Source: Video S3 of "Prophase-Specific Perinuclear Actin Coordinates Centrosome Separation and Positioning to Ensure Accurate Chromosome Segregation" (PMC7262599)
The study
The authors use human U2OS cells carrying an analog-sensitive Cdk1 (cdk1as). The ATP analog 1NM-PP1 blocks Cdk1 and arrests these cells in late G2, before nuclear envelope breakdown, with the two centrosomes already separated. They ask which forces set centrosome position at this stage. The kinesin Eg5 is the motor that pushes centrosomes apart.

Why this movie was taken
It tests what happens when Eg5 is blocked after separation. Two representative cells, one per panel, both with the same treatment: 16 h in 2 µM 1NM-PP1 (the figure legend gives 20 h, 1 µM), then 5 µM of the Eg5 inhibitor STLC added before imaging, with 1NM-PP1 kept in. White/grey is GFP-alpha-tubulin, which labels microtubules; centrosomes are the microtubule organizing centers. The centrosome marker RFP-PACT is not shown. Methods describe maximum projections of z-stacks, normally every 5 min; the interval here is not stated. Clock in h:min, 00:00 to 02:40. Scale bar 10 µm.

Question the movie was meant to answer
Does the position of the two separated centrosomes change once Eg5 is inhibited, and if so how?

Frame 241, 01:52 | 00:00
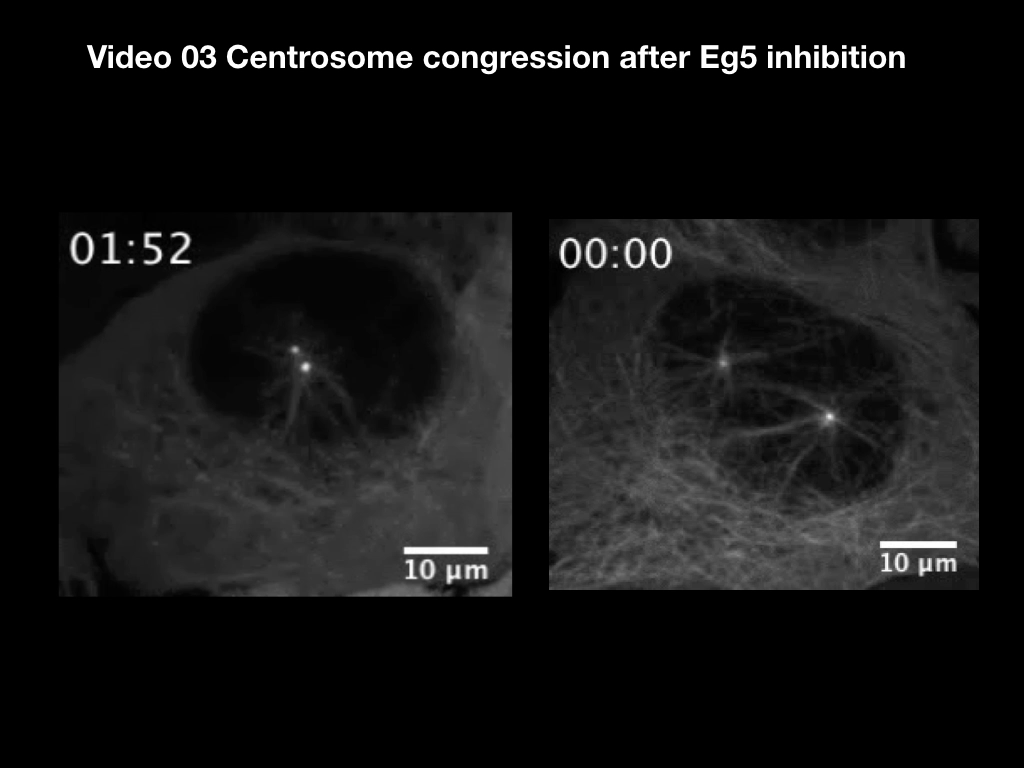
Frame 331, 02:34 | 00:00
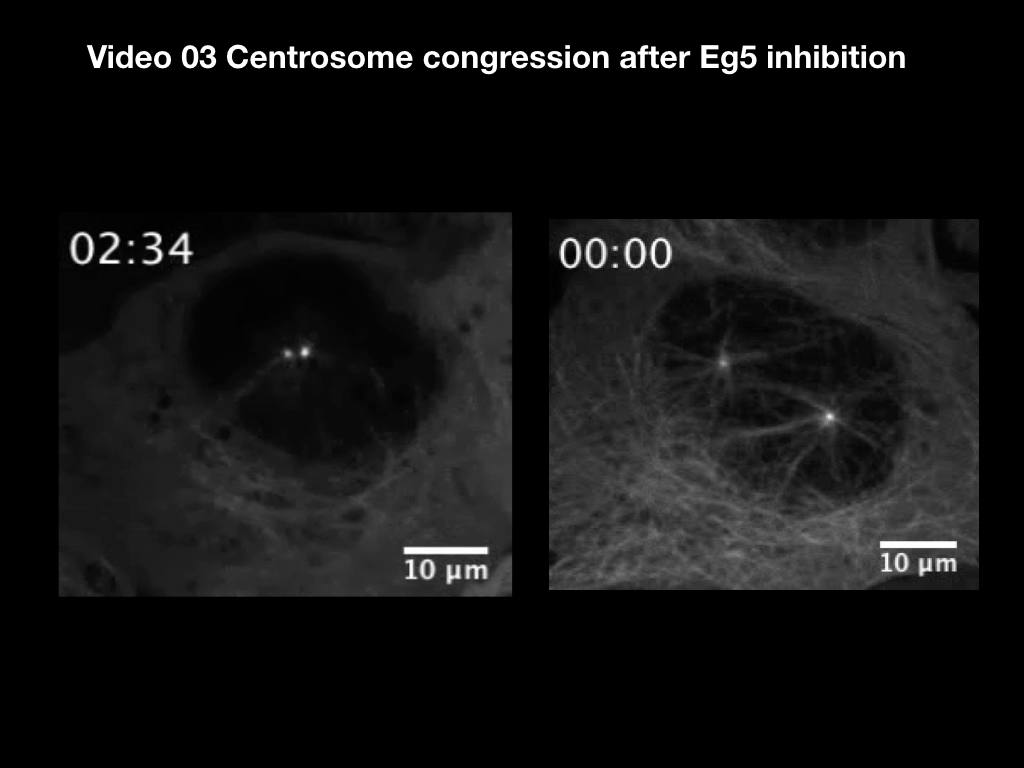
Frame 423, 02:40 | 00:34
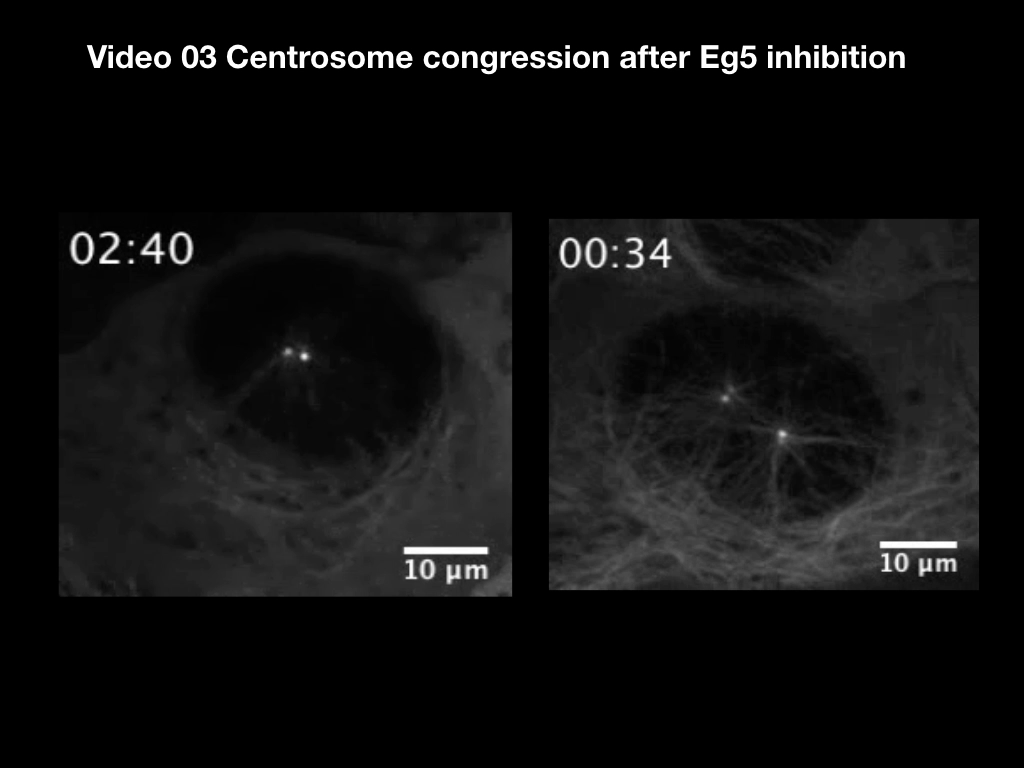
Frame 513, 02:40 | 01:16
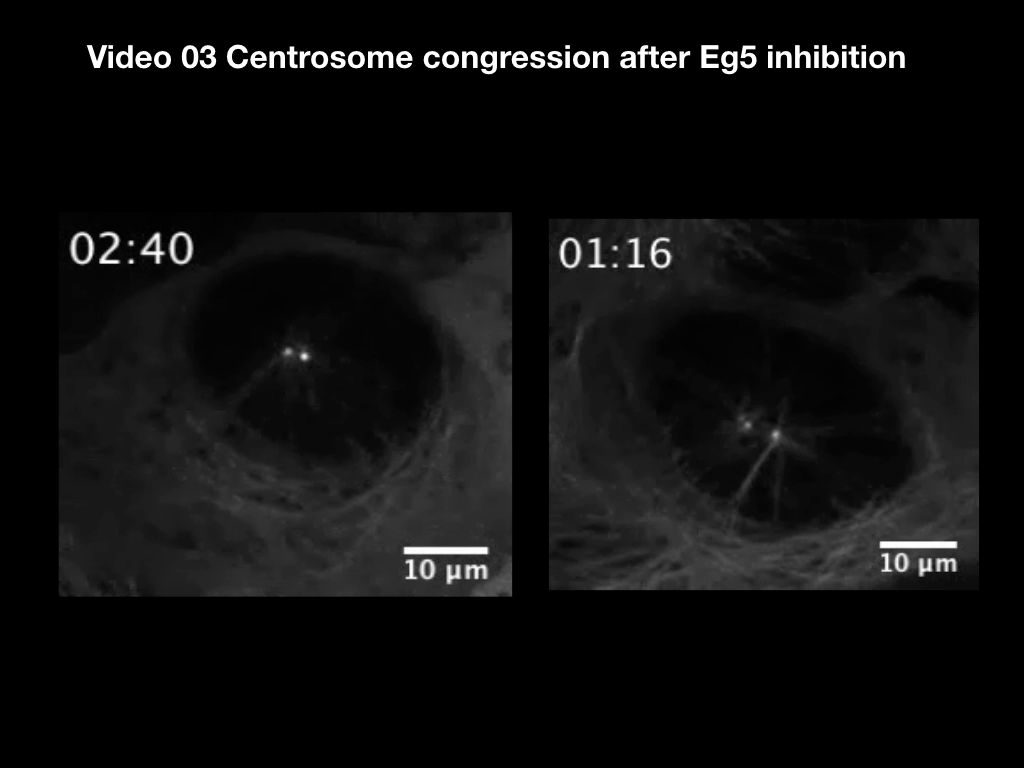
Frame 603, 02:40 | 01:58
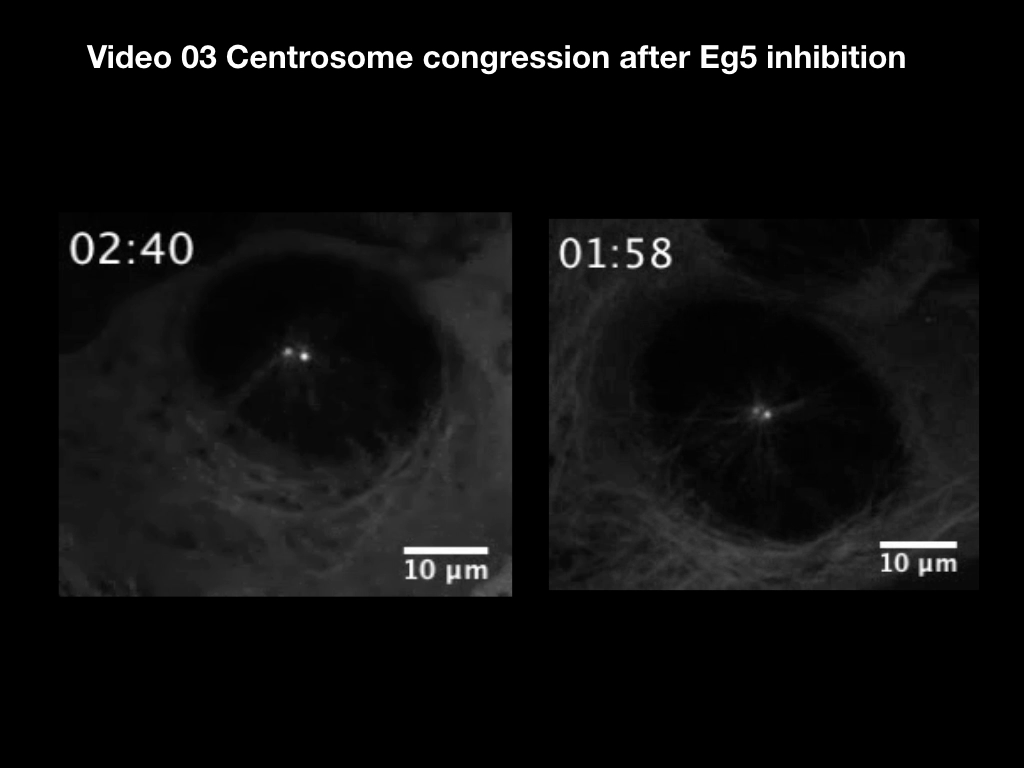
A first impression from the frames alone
Approach stalls at 7-9 µm for about 25 minutes, then resumes as a rapid step. Seen: spacing hovers around 7.5-9 µm from 00:34 to 00:58, then falls under 5 µm by 01:06. The first cell crosses the same distance range without an obvious stall. A constant force against simple drag predicts smooth closure. Inference: a resisting element (nuclear tether, actin structure, opposing pull) may hold and then yield, or the inward force may switch on in episodes.

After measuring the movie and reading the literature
Approaching centrosomes pause halfway, then close quickly
In one of the two cells filmed after the motor holding the centrosomes apart was blocked, the centrosomes came together, hovered about 8 µm apart for roughly half an hour, then closed quickly; the paper already describes pausing and speeding up in this assay, and one cell cannot show that anything held them.

When Eg5 is blocked in G2-arrested cells, separated centrosomes come back together. The first reader saw one cell do this in two bouts with a wait between. That is correct for 1 of the 2 cells filmed; what it means is untested, because the movie shows no actin, dynein, force or depth.

I tracked both centrosomes in all 81 images, one every 2 min without gaps. Spacing fell from 15.4 to 8.5 µm in 30 min, stayed at 8.2 ± 0.56 µm with zero slope until 58 min, went from 9.1 to 4.6 µm in 8 min, and settled at 1.5 µm by 84 min. The other cell crossed the same range in about 6 min.

The wait is real in space. Measurement scatter is near 0.1 µm. Steady approach hidden along the optical axis would need about 10 µm of height, more than the 7.7 µm stack in Methods. A straight-line approach with small jitter does not produce it. But a drifting random walk can: shuffling the cell's own steps gives stretches this long in 4-13% of trials, steady drift with within-phase noise in 5.5%, and the test would detect a true hold only about half the time. So a clamp that holds and yields is neither shown nor excluded.

The paper already contains the pattern. It says control centrosomes pause briefly on reaching the nuclear envelope, then move on, with median speeds of 0.10 and 0.48 µm/min in 20 cells. Individual tracks among its 80 contain flat stretches. The tracked cell of Video S5 also lingers near 10-12 µm before collapsing, making 2 of 4 control cells that I could examine. Evidence against a general rule: the left cell and Video S6 do not wait, control tracks aligned to drug addition slow down rather than speed up (Fig 6E), and late steepening elsewhere is partly a product of aligning to contact.

One thing is left over. Here both centrosomes overlie the nucleus from the first frame, so the published trigger does not obviously apply. A projection cannot say whether attachment was still being made.

Best reading: irregular congression under contested forces (about 55%, inferred). Pure random drift (20%) and a yielding load (20%) remain. The kinesin-1-depleted mean still shows a plateau near 8 µm, which speaks against kinesin-1 as the holder. No outside paper found in four searches reports this pause. Low interest.

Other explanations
1) Biased random walk with no change of state: about 20% as a complete account; p 0.04-0.13, power 47%. It shades into the best explanation. 2) A resisting element (actin, nuclear attachment, kinesin-1 push) that holds then yields: about 20%. For: fast step at twice the first speed; mean tracks of kinesin-1-depleted (Fig S2B) and MCAK-depleted cells (Fig 3B) sit near 8 µm before closing. Against: those are perturbed cells aligned to contact; the pair swings by 1.8 µm rather than being fixed; cause untested. Depleting kinesin-1 leaves the plateau in place, which speaks against kinesin-1 as the holder. 3) Smooth closure hidden along the optical axis: under 3%. Constant-speed 3D closure needs at least 9.7 µm of height difference at 32 min, more than the 7.7 µm stack in Methods, if that stack applied here. 4) Splice, frozen frames or mis-tracking: about 1%. 5) Drift or in-plane rotation cannot change spacing.

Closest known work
Nearest: PMC7262599 (source; opened): same cells and drug, reports a pause followed by faster travel. Left as new: only that in this one cell the hold occurs with both centrosomes already overlying the nucleus in projection, not at first contact. PMC2850381 (passages opened): dynein and kinesin-1 oppose each other at the late-G2 nucleus and Eg5 pushes centrosomes; same force players, no approach pause in the passages returned. PMC10791920 (opened by keyword): LINC and prophase centrosome positioning; only reference-list hits. PMC4490568 and PMC9393730 (not opened, abstract openings only): antagonists of Eg5-driven separation, and collapse on Eg5 inhibition in RPE-1; no pause mentioned there.

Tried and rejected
Two early trackers discarded: wrong starting points; loss of a left-cell centrosome at 14 min (right cell good). Threshold nuclear masks leaked; ellipse fits show position over the nucleus but jitter, so radii were not used. S5 circle reading was corrupted by overlapping marks, redone with a few transition frames still low, so Fig 4B was used as a check. S6 tracking failed in two images (37, 97). Optical-axis closure rejected by bound. Claim of a general slow-then-fast approach withdrawn after Fig 6E and the contact-alignment bias.

